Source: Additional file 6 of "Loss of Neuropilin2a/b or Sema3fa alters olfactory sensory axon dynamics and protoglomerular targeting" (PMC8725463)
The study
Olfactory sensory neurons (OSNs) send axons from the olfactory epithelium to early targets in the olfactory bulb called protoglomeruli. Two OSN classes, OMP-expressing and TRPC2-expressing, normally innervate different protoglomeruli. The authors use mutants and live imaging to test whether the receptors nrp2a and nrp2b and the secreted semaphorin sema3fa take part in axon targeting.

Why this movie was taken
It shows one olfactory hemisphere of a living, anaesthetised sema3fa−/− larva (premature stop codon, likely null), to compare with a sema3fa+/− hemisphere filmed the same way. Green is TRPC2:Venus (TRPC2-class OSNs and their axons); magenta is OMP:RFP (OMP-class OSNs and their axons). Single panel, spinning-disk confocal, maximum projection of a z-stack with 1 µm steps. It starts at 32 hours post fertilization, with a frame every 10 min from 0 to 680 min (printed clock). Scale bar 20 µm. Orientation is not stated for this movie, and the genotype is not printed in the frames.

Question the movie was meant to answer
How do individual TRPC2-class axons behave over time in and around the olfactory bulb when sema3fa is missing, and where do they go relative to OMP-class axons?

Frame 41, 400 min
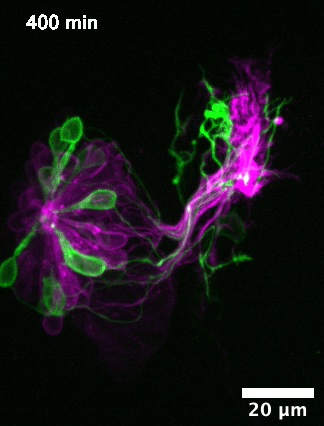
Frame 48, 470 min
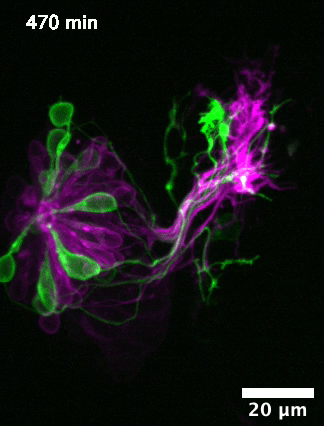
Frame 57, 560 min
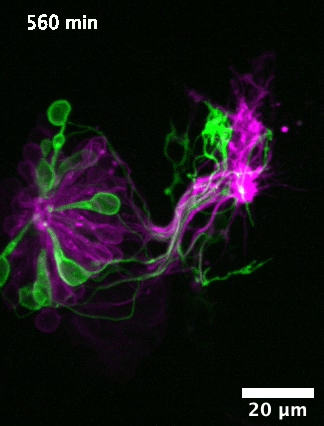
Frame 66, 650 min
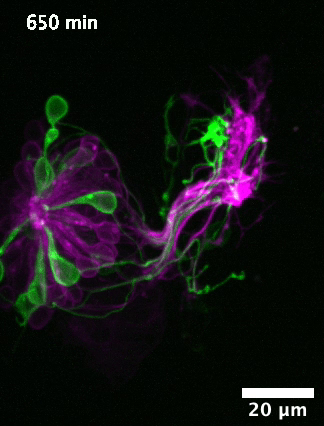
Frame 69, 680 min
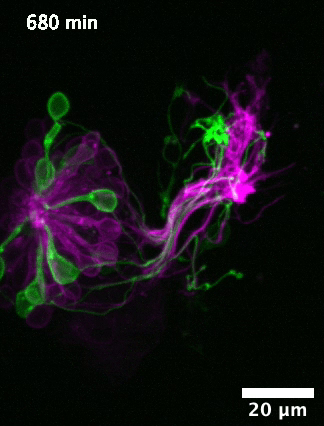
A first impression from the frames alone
A sharp border between the two axon classes becomes clearer without sema3fa. Seen: early on (0-150 min) the TRPC2 terminal and the OMP neuropil overlap in places and interdigitate. From about 340 min the dense TRPC2 arbor abuts the OMP mesh along a fairly clean edge, with little overlap even in projection, and this holds to 680 min despite constant remodelling. Little overlap in a maximum projection is strong evidence of separation, because projection can only add overlap. Inference: local class sorting here works without sema3fa, perhaps by homotypic adhesion, contact repulsion or other cues. Sema3fa might then govern wider territory choice more than boundary formation.

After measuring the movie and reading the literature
Smell-nerve classes stay separate without sema3fa
In the one filmed fish lacking sema3fa, a cluster of one type of smell-nerve ending stops overlapping its neighbour of the other type within about five hours, much as in a fish that keeps one good copy, and the source paper already says that the two types still mostly stay apart without this signal.

The decisive test could not be run: there is one sema3fa-null movie, a maximum projection, so per-slice overlap in several mutants and heterozygotes is out of reach. What follows concerns one terminal in one mutant hemisphere.

The zebrafish olfactory nerve carries two neuron classes whose endings must settle in separate neuropils. The first reader saw the lateral TRPC2-class ending first overlap the OMP-class neuropil, then abut it along a clean edge.

The loss of overlap is real in projection. The share of terminal pixels with strong red falls from 0.36-0.44 to 0.02. Red dims by 38%, the obvious artefact, but matching brightness globally (0.37-0.44 to 0.05-0.07) or setting the threshold by local OMP brightness (0.37-0.44 to 0.04) leaves the fall. The same measure reads nearly 1.0 where overlap is plain. At a looser threshold, about 0.15 remains.

Several details count against the claim. The change is earlier, mainly at 160-240 min and complete by about 320 min. Edge width stays at 5-6 um, so the border is not sharper. Across all green in the distal bulb, matched overlap is 0.53 at the start and 0.47 at the end. Part of the early overlap is a few bright streaks that vanish; they may be withdrawn neurites or fibres at another depth. The OMP axis turns about 10 degrees, so geometry may contribute.

The sema3fa heterozygote ends the same way (0.03 against 0.07), as does the nrp2a heterozygote. Neither shows an overall decline, though with the local threshold the sema3fa heterozygote rises to 0.21 and falls to 0.03. Wild type is separated at 72 hpf. The nrp2a mutant was not measurable.

The simplest explanation is that ordinary protoglomerulus formation goes ahead here without sema3fa. The source paper essentially says so: the classes do not intermix freely, clusters become recognisable at about 36-38 hpf, no fascicle mixing was detected without sema3fa, and this repulsion cannot be the only mechanism. Fig. 6D shows stills apparently of this hemisphere.

The further idea, that sema3fa governs territory more than boundaries, is only partly supported: TRPC2 axons do enter OMP protoglomeruli in mutants, the CZ in about half of bulbs in one cross. Adhesion or repulsion as the cause is untested. Only the local time course is unreported, and interest is low.

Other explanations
1. RFP dimming or desaturation creates the edge. About 5%. For: red falls 38%. Against: two brightness corrections leave a roughly six- to tenfold fall, mostly before appreciable dimming.
2. Rotation or growth of the bulb moves structures apart in projection, so the early overlap was never intermixing. About 45% as a contributor. For: the OMP axis turns about 10 degrees, the terminal shifts about 2 um; overlap depends on view in the wild-type rotation. Against: discrete white streaks disappear. Needs z-stacks.
3. One or a few OMP or double-labelled neurites crossed the terminal and withdrew. About 50% as a contributor. For: bright streaks in frames 11-20. Against: a fibre at another depth looks the same.
4. Video chroma compression hides weak red beside bright green. About 20% as a contributor to the low late values. For: checkerboard mottling in the terminal. Against: green is similarly bright when overlap is high.
5. A particular adhesion or contact-repulsion cue does the sorting. Untested here; the paper expects other cues.

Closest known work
Nearest: PMC8725463 (the source, opened): same conclusion that most class separation survives loss of sema3fa. Left as new: only the local time course at one terminal.
PMC5637265 (passages opened): OMP and TRPC2 classes target complementary, non-overlapping protoglomeruli at 3 dpf in normal fish; no time course, no sema3fa mutant.
PMC13043054 (passages opened): delta-protocadherins contribute to zebrafish protoglomerular targeting, a candidate adhesion family; the passages returned contain no TRPC2/OMP border test.
PMC5550979 (not opened; abstract): border sharpening by Eph-ephrin repulsion in cultured cells; another system.
Mouse Sema3F/Nrp2 mutants, where vomeronasal axons only occasionally stray, are known here only through the source's Discussion.

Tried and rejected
- Dimming or saturation as the whole cause: rejected.
- Sharper edge: not found; width unchanged.
- Bulb-wide unmixing: not supported; gain-matched overlap returns to 0.47.
- Separation special to the mutant: rejected, heterozygotes end the same way.
- My own first view that the heterozygote never clears: withdrawn after the local threshold showed 0.21 falling to 0.03.
- Duplicated frames: none.
- Green-to-red bleed-through: checked only in a soma lying over OMP cells; uninformative.
- nrp2a-/- measurement: discarded, tracker switched axons.
- Literature searches found no other report of this border in sema3f or nrp2 mutants.

